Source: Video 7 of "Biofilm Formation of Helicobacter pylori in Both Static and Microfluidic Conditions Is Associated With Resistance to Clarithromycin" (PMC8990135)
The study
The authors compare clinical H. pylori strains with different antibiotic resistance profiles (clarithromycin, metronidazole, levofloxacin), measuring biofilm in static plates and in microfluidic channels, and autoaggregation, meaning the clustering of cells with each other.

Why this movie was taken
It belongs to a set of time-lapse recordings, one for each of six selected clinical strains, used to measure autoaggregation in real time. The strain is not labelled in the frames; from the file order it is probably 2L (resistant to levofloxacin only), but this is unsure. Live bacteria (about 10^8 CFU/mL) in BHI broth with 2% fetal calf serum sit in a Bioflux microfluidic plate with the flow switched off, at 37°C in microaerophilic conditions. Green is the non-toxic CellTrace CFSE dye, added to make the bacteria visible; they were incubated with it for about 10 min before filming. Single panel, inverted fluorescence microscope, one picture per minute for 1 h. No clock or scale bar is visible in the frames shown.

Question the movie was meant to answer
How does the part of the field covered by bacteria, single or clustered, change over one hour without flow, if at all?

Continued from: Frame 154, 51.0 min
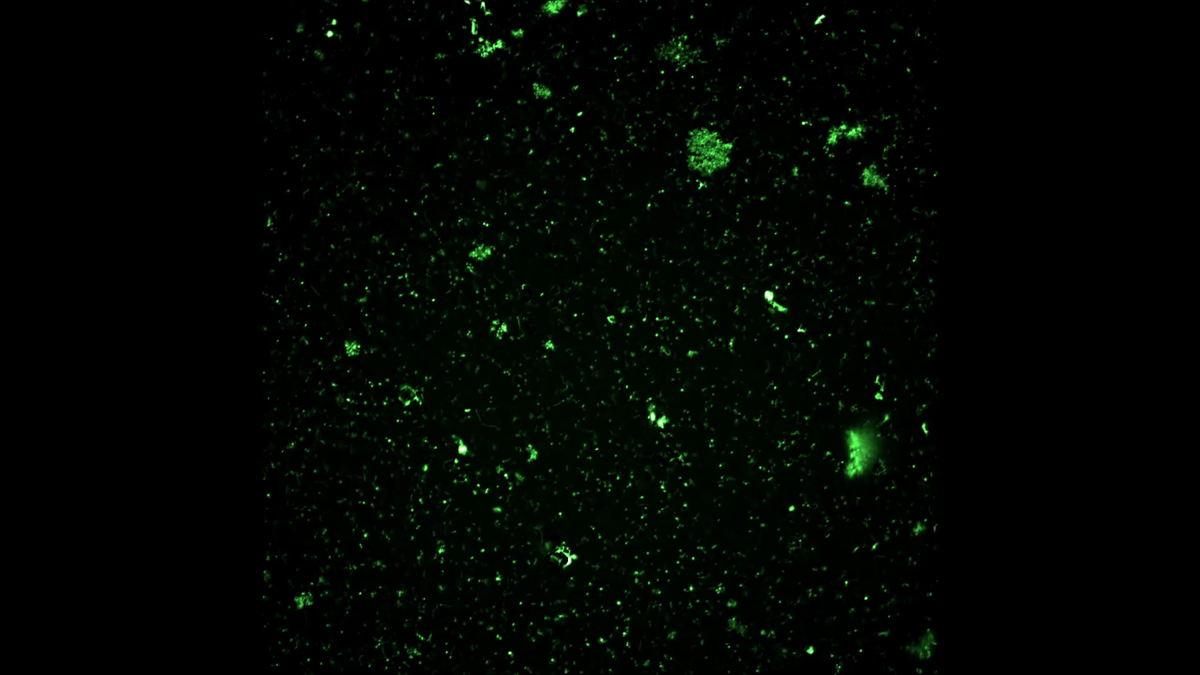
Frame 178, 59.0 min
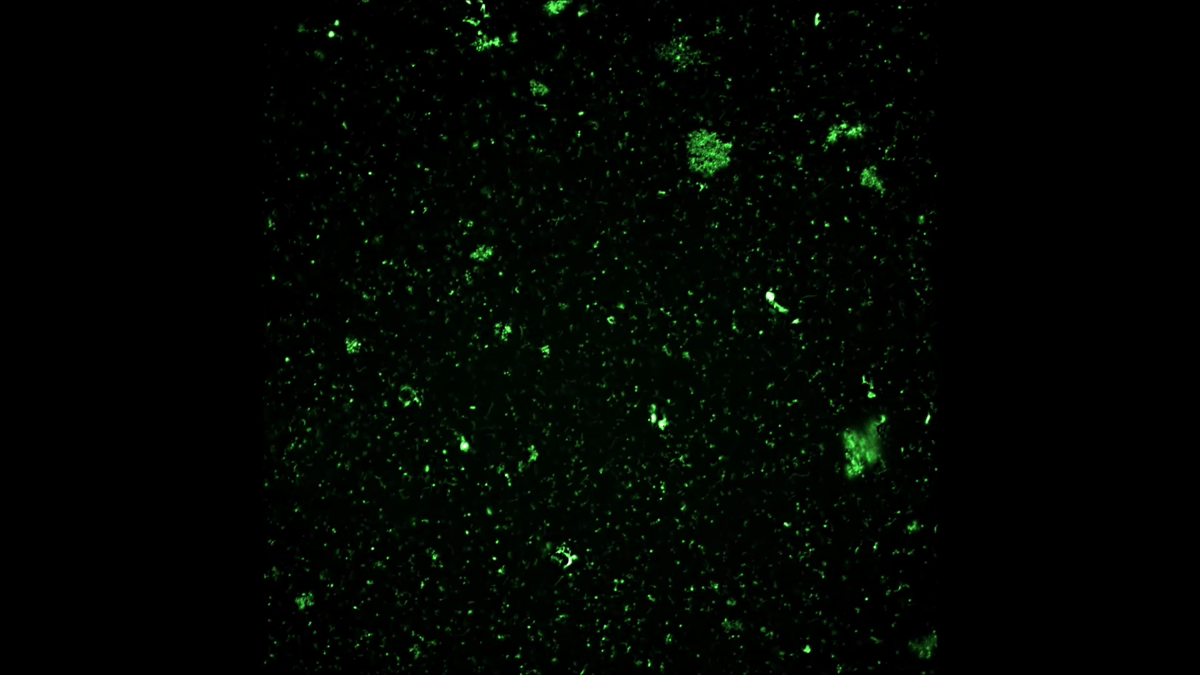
The newest aggregate is settling against the plate as a coherent mass several cells deep. Its hazy body resolves into bright packed bacteria within about a minute and a half of the last note, then its outline hardly changes. The upper part toward the field edge stays blurred through 59 min, so it probably sits on a thick or uneven base rather than spreading into a single layer. It shows no recruitment from the cells around it.

No other large aggregate lands, and scattered bodies rise only slightly, so covered area is nearly flat from 55 to 59 min. Most groups that crept earlier have almost stopped, and not all at once: the loose cluster slowed by about 20 min, the two-lobed body by 30 min and the compact body after about 46 min. Staggered stopping suggests that attachments firm up group by group, although waning residual flow may add to it. The short edge strand still pivots, and the small group above the new aggregate shifts sideways. The upper chain tilts, comes closest to its clump at 57 min and then swings away, so the two never visibly join.

Over the hour so far, scattered cells and arriving ready-made clusters have added similar amounts of covered area, scattered cells more in the first three quarters and clusters more after about 46 min, while the large cluster persisted without visible growth. Where the arriving clusters assembled remains unseen.

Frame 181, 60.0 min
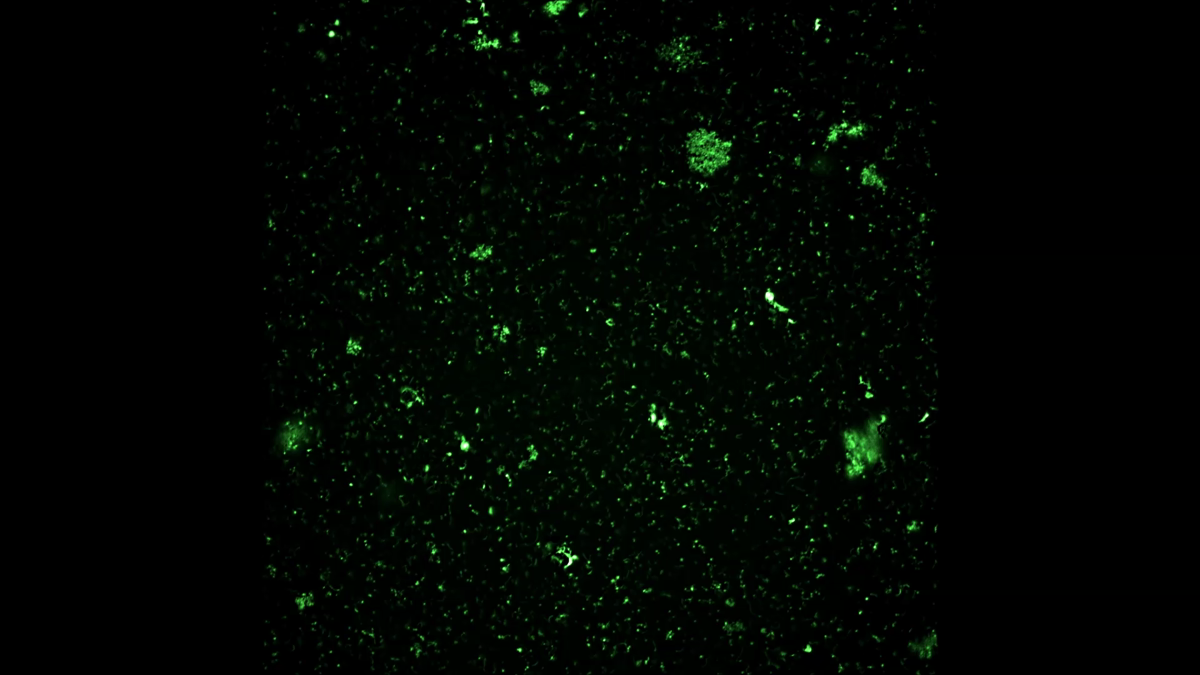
The supply of preassembled aggregates has not run out: a broad clump, about 70% as wide as the large rounded cluster, reaches the imaged plane near the left edge, where a minute earlier only scattered cells lay. Some of its bacteria are already distinct against a hazy body, so it is probably several cells deep and still settling. Two much fainter hazes, one below the ring-like cluster and one between the large cluster and the branched aggregate, may be further clumps still out of focus; with no later frame, their landing cannot be confirmed. The brief flat stretch in covered area was therefore a pause between deliveries and not a firm plateau.

The neighbouring scattered cells are not visibly depleted, so this clump again formed elsewhere, perhaps in suspension. The large and ring-like clusters hold their outlines without clear recruitment, and the small group parked below the large cluster is still separate from it, while the short edge strand tilts again on its partial tether. The hour ends with scattered cells at about twice their starting number and the latest gains coming in steps, by delivery rather than visible growth on the plate.

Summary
*Helicobacter pylori* cells can stick to one another through surface proteins; in a laboratory strain this needs the adhesins AlpA and AlpB but not flagella or motility (PMC13393416). CFSE shows only where bacterial material lies. Here most bodies begin dispersed, but a large rounded cluster and several smaller groups already hold about half of the covered area at 0 min. Two supplies then add bacteria to the imaged plane. Scattered cells accumulate, probably by sedimentation, from roughly 310 bodies at 0 min to 515 at 22 min, 605 at 44 min and 685 at 60 min. Ready-made aggregates also land, appearing as hazes that sharpen within a minute or two: small ones at 10 to 22 min, a branched one at 28 min, several at 43 to 48 min, a thick one at 50 to 52 min and another at 60 min. Cohesion outlasts anchorage: many groups creep or pivot as units, then most come to rest at different times, whereas the large and ring-like clusters stay nearly in place throughout without visible recruitment.

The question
The area covered by bacteria increases over the hour. It roughly doubles after allowing for cells that brighten in place by about a third, probably through continued dye conversion; without that allowance it nearly triples. Scattered cells and larger groups contribute similar amounts: scattered cells supply more of the gain until about 46 min, and arriving clusters most of it afterwards. Coverage is nearly flat from 55 to 59 min, then rises with one more landing. The movie answers the direction of change clearly but the cause only partly. Settling into focus enlarges covered area without any new cell-to-cell adhesion, and settling tests in general mostly register aggregation that has already taken place (PMC6605025), so this rise alone does not measure autoaggregation. No cluster visibly grew cell by cell, and the closest approach between two clusters, near the upper edge, never closed its gap. The same general pattern, more scattered cells and more clusters, appears in two other films of the set. The strain is uncertain, and this is one field.

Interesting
First, the thickest aggregates land late (50 and 60 min), although large ones should sink fastest. They may assemble in suspension or detach from other surfaces. The timing is clear; the cause is a guess. Confocal stacks through the channel depth, with formalin-killed cells to separate settling from active processes, would test it.

Second, the large cluster keeps nearly the same outline from 0 to 60 min while free cells around it about double. A small group even creeps up to it between 20 and 30 min, then stays parked beside it for half an hour without joining. The cluster's surface may be poorly adhesive, or adhesion may have been set during earlier growth. I am fairly confident about the outline, though growth in depth is hidden. Adding cells with a second dye would reveal recruitment.

Third, groups differ in anchorage and seem to gain it one by one: the loose cluster stops creeping by about 20 min, the two-lobed body by 30 min and the compact body after about 46 min. Waning flow alone should slow them together, so protein contacts with the plate may be forming separately. Scattered cells show no such trend: the share that keeps its place from one picture to the next stays near three in ten. The movement is clear; the mechanism is not. Stepwise flow, protease treatment and non-motile mutants could separate attachment from motility; DNase would be a useful contrast, since in the laboratory strain it did not prevent aggregation whereas proteinase K did (PMC13393416).

